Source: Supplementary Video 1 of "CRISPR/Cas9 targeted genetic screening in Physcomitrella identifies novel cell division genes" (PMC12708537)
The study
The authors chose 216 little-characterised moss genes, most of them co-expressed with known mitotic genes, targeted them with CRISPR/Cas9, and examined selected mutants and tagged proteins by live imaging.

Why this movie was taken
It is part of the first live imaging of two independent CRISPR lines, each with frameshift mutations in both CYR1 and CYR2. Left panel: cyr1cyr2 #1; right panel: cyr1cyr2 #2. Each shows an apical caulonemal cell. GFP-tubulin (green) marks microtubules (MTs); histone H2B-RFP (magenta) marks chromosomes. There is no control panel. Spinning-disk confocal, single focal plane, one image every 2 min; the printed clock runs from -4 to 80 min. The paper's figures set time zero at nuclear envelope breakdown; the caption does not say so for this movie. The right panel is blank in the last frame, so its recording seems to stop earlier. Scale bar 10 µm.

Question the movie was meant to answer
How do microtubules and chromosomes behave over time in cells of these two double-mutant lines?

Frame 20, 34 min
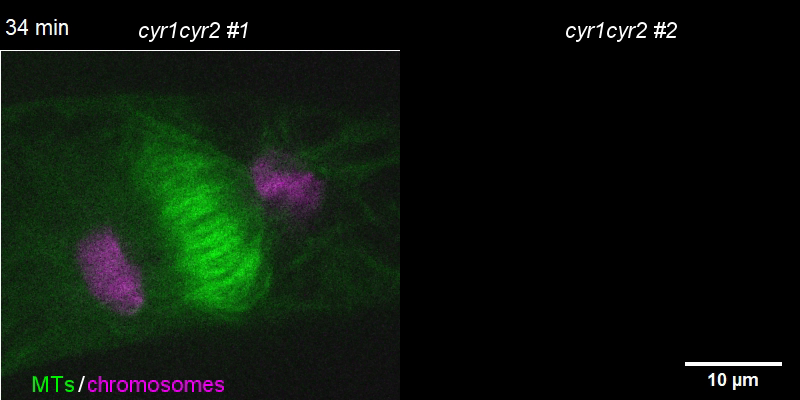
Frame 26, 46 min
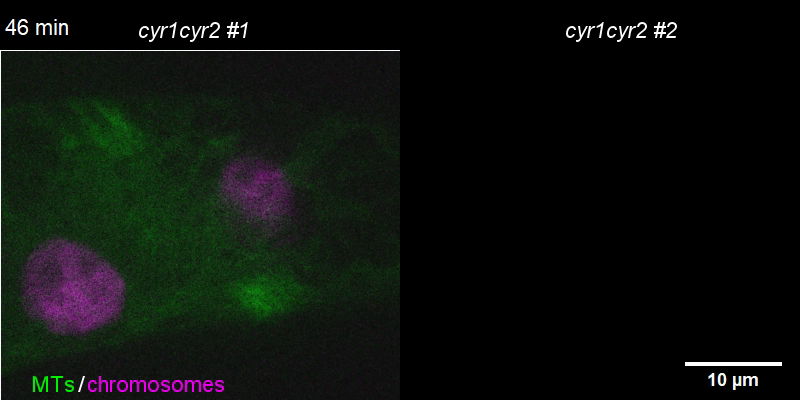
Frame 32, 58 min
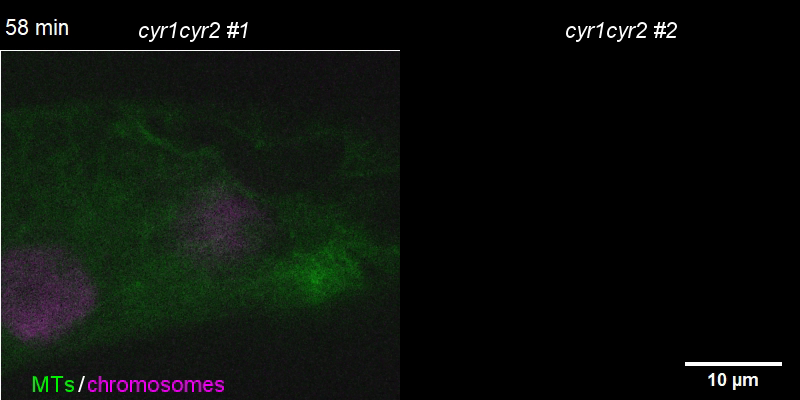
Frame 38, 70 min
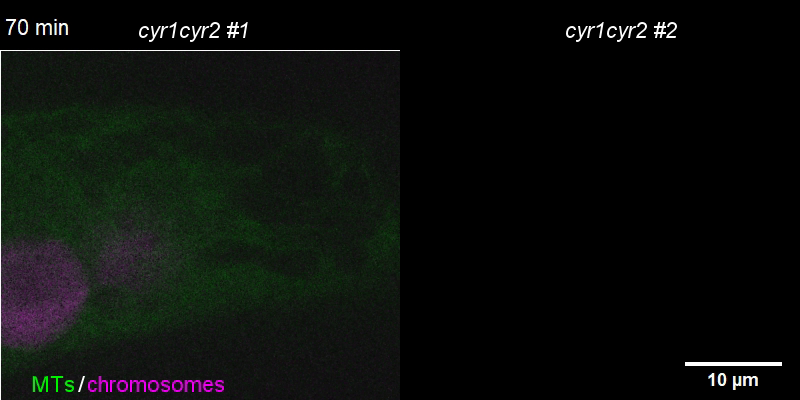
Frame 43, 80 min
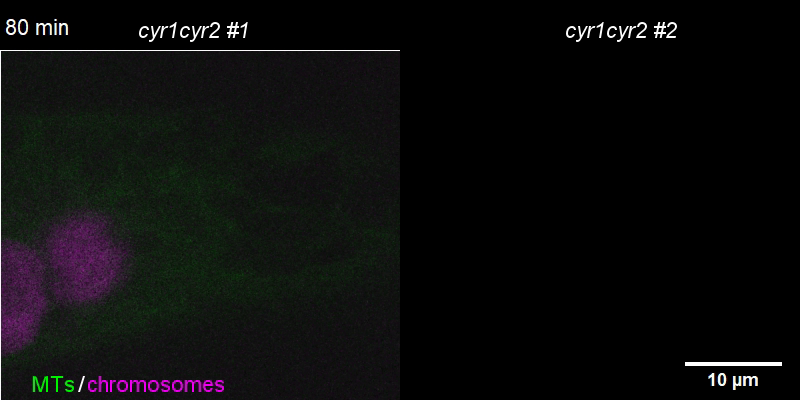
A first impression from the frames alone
The vacuole-side nucleus crosses the expected plate position, catches its sister and both move on together. Seen: the vacuole-side nucleus moves about 10 µm toward its sister between 58 and 70 min while the sister hardly moves. They then travel a further 4-5 µm as a pair with the cell outline nearly fixed. No boundary is visible. Known: free passage of a nucleus across the division site is used in moss to score failed cytokinesis. Inference: both nuclei obey one tipward polarity cue, as if the cell regards itself as one apical cell; the trailing nucleus does not behave like a subapical-cell nucleus. Attraction to the sister and independent transport on the same tracks are not separated.

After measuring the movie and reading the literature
Failed division lets a nucleus rejoin its sister
In one mutant moss cell whose division failed, the rear daughter nucleus turned back across the place where the dividing wall should be, came up against its sister about 45 to 50 minutes after the chromosomes separated, and the two then moved on at similar speed.

The cause of this movement is untested: there is no membrane marker, z-stack, tip in view or drug treatment, and only one failed cell was filmed long enough (n=1 of 1).

When a moss apical cell divides, the daughter nuclei move apart while a wall forms. Control and LACH-depleted cells in Video 4 separate until they leave the field. A cyr1cyr2 #2 cell in Video 2 whose phragmoplast reaches the cortex does likewise: its rear nucleus first moves about 2 µm back, then travels rearward, despite a second phragmoplast.

The line #1 cell in Video 1 differs. After anaphase at 26 min the nuclei reach 19-22 µm apart. The vacuole-side nucleus drifts back from about 38 min, crosses the former mid-plane at 60-62 min, and lies 12.3 µm beyond it at 80 min. From 58 to 70 min it covers 10.4 µm while its sister's edge is almost still. From 70 to 80 min both move about 4 µm. The outline stays fixed and the lower phragmoplast remnant moves the opposite way, so drift or whole-cell flow does not explain it. The nuclei end abutting in one focal plane, still as two bodies.

The supported conclusion is failed cytokinesis. The source paper says so in its caption and text: failure in 2 of 3 line #1 cells. Free nuclear passage is the published moss criterion (PMC6433463). Evidence against is modest but real: the nucleus crosses out of focus, a dim gap persists between the nuclei, and my test for a dark wall line was not sensitive enough to count. I found no description or plot of reunion or paired travel in the passages and Fig. 2. Supplementary Fig. 1, which shows binucleated cells, could not be opened.

The claim that both nuclei obey one tipward cue is not established. 'Tipward' is inferred from dense cytoplasm at the left. A shared cue fits the similar speeds after 70 min, but before that one ran while the other waited. The sister may already have been in place, the sisters may attract, or an undivided cell may re-centre its nuclei. The early backward drift is not distinctive, because Video 2 shows a small one too. The second failed cell in Video 1 stops about 20 min after anaphase, before line #1's time of crossing.

What is left as new is the measured course of one reunion. It could bear on the single spindles reported in multinucleated moss cells, but needs many cells, a membrane marker and a view of the tip.

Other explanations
1. Attraction or coupling between sisters. For: approach until apposed, then similar speeds. Against: no MT bundle seen joining them, though GFP is dim by then. About 25%, untested.
2. Re-centring in an undivided cell. For: needs no special signal. Against: nothing decisive; tip and cell length are out of view. About 25%, overlaps the cue model.
3. Cytoplasmic flow or vacuole push. For: vacuoles remodel at the right. Against: the phragmoplast remnant moves the opposite way, and the vacuole edge does not follow the nucleus. About 10%.
4. Stage drift. Excluded by the fixed outline and opposed motions.
5. An intact oblique or curved wall. For: the phragmoplast remnants drift apart along the cell edges, the nucleus crosses out of focus, a red valley persists between the nuclei, and the GFP test for a wall is not sensitive. Against: the nuclei abut in one focal plane 12 µm beyond the mid-plane, and the authors call the cell failed. About 8%.

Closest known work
Nearest: PMC6433463 (opened; text only, its movies not viewable). Kinetochore RNAi in the same moss cell type causes cytokinesis failure, concluded when the nucleus moves without restraint of the cell plate. It reports cells with two large nuclei, and 10-25% of multinucleated apical cells later dividing with a single spindle, which implies (my inference) nuclei lying close. Same: free nuclear passage after failure. Left as new: the measured time course of reversal, apposition and similar-speed travel in one cyr1cyr2 cell.
PMC8298521 (opened): says KCH kinesins mediate nuclear positioning in moss. Different: not binucleate cells.
PMC12619088 (opened): moss ipcs mutants have incomplete walls. Different: no nuclear movement in the passages read.
PMC3510051 (not opened; abstract opening): binucleate fly R8 neurons send one nucleus away by kinesin, an opposite outcome.
Key moss kinesin-14 transport work was not found in the open collection and is not used as evidence.

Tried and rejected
- Single-threshold segmentation merged caption text and touching nuclei; redone with a text mask and watershed.
- Circle fit of the cropped sister is unreliable; right edge used.
- Drift and whole-cell flow tested and rejected.
- Line #2 panel of Video 1 as a repeat: its right nucleus moves back about 3.5 µm from 14 to 22 min, then blurs near the same site without crossing.
- Early return as a sign of failure: rejected, since the Video 2 rear nucleus also moves about 2 µm back (52 to 42 px, 0 to 12 min) before leaving.
- Wall search in GFP: inconclusive, its positive control was not clear.
- All ten searches used; no paper tracking reunion of sister nuclei in moss was found.

